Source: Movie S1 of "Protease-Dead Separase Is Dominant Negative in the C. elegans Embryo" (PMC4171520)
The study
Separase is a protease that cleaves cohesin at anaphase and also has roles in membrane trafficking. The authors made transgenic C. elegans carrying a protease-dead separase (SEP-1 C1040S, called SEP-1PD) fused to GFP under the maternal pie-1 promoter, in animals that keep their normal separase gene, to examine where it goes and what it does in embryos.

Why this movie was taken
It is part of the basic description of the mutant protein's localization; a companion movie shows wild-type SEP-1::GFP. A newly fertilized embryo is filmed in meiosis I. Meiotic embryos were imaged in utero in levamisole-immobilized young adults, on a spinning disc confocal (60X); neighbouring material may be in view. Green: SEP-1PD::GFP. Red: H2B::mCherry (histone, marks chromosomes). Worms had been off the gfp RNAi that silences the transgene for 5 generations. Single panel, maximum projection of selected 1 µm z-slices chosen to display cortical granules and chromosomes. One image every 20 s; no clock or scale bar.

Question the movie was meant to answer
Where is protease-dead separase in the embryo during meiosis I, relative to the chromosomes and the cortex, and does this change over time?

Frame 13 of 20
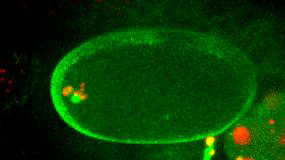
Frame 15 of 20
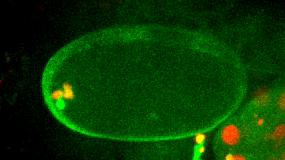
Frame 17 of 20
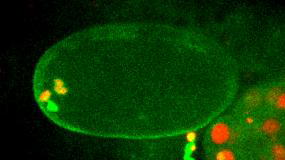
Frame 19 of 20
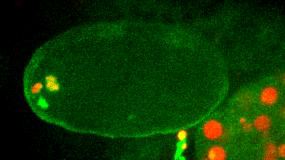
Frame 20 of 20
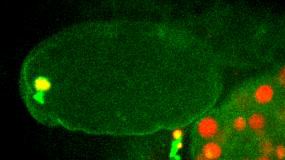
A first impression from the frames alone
Two separated chromosome sets are replaced by one large SEP-1PD-coated mass with no visible polar body. Seen: two clear sets in frames 17-19, the outer one near the rim and then drawing slightly inward. In frame 20 there is a single rounded mass, brighter in SEP-1PD and roughly the size of the unseparated complement in the early frames. Inference: extrusion may have failed and the sets recoiled together. A rotated spindle, or the outer set leaving the selected slices, would look similar. This is one final frame.

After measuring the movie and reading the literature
First polar body may fail with protease-dead separase
In one worm egg carrying a dead form of separase, the chromosome set due to be discarded never visibly left the egg, and in the last frame only one chromosome mass is seen, but that single frame also shows a changed view, so rejoining is not proven.

At the end of meiosis I a worm egg should pinch off half its chromosomes in a polar body. What decides this case cannot be tested here: there are no unprojected slices, no membrane marker and no later frames. It is one embryo, and the single mass is seen in one frame.

What is seen: in this egg, carrying protease-dead separase, two histone-marked sets are clear in 4 of 4 frames 16-19, and one rounded, strongly GFP-coated mass is present in frame 20. The outer set does not draw inward beforehand in any convincing way.

Frame 20 is weak evidence for rejoining. It is the biggest step change of the movie: registered green correlation falls to 0.762, from at least 0.886 in the ten steps before. A nucleus appears abruptly in the neighbouring embryo, though that region's overall red pattern stays well correlated (0.901). The GFP blob shifts too. Tilt or changed slices could overlap or hide the outer set. In wild type the inner set doubles in area in one step with its polar body still separate, and brightness varies 20-30% without any change in DNA. In favour, the mass lies near the joint centroid of both sets, and its size and flux (169 px, 32562) fit their clipped sum (163, 34059) better than the inner set alone (143, 24557).

The better evidence comes earlier. A separate separase-GFP line lies between the sets in 11 of 11 wild-type frames 15-25 but in 0 of 4 mutant frames 16-19. The outer set is 11.5-14.5 px inside the egg outline in those 4 mutant frames and at most 3.4 px inside in 14 of 14 wild-type frames 16-29. Against this, the wild-type line also vanishes in frames 26-29 with the polar body out, and a polar body above or below the egg would project inside the outline. I put no completed extrusion by frame 19 at 65% and true rejoining at 45%; both are judgements. That protease-dead separase caused it is inferred, not tested.

The paper does not report this in the passages and figures read. It labels the movie, and Fig. 1D, as polar body extrusion.

The kind of event is known. Blocking separase with stable securin gives segregation and polar body defects in 28/31 embryos, and furrow regression releasing chromosomes back is described after mei-1 RNAi. The authors' 2017 paper on protease-dead separase could not be opened and may already contain it. What remains is modest: the published example of extrusion may show its failure.

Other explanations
(a) Tilt, so two separate sets overlap in the maximum projection, about 30%. For: whole-image step change, and blob-to-inner-set distance shortens. Against: a maximum overlay predicts 153 px and 27645, below the observed values but within intensity variability.
(b) The outer set left the selected slices while the inner set brightened, about 20%. For: a neighbouring nucleus appears at once; in wild type the inner set jumps from 50 to 98 px between frames 26 and 27 with the polar body still separate. Against: the mass shifted towards the joint centroid beyond drift.
(c) Cut or longer time gap as sole cause, under 5%: drift per frame is unchanged.
(d) Saturation or bleaching: rejected as the cause. Clipped red pixels are similar (21 and 31) and the bodies were resolved up to frame 19.

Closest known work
Nearest opened: PMC10760073 (passages read). Non-degradable securin, a separase inhibitor, causes chromosome segregation and polar body extrusion defects in 28/31 embryos, most without polar bodies. Same pathway and outcome; differs in using securin. What is left as new is only a possible single example with protease-dead separase in which the two sets had parted first.
PMC5638362 (Bai & Bembenek 2017, protease-dead separase inhibits chromosome segregation and RAB-11 vesicle trafficking): could not be opened and may already report this.
PMC7571700 (passages read): with mei-1 RNAi, 3/11 oocytes pinched, regressed and released chromosomes back; same behaviour, different gene.
PMC1635065 (passages read): eggshell mutants fail to extrude and keep all maternal DNA (12 chromatid pairs at meiosis II).
PMC10156168 (passages read): polar body failure after BUB-1 and CENP-C loss.
PMC4171520 (source, passages read): no report of failure.

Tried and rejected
DNA content by integrated red: known-unchanged chromosomes vary by 20-30% between frames. Growth and brightening as proof of fusion: the wild-type inner set doubles its area in one step without fusion. Missing GFP line as proof of failure: also missing in 4 of 4 late wild-type frames 26-29 with a polar body. Barrier test in mutant frames 7-9, 13-15 and 20: not measurable, sets touching or gap too small; frames 10-12 also show no separate line but are midzone stage, and wild-type frames 11, 12 and 14 likewise have little or none. Inward drawing of the outer set: not found. Double contour at frame 20 as a polar body envelope: visible but not interpretable without a membrane marker.

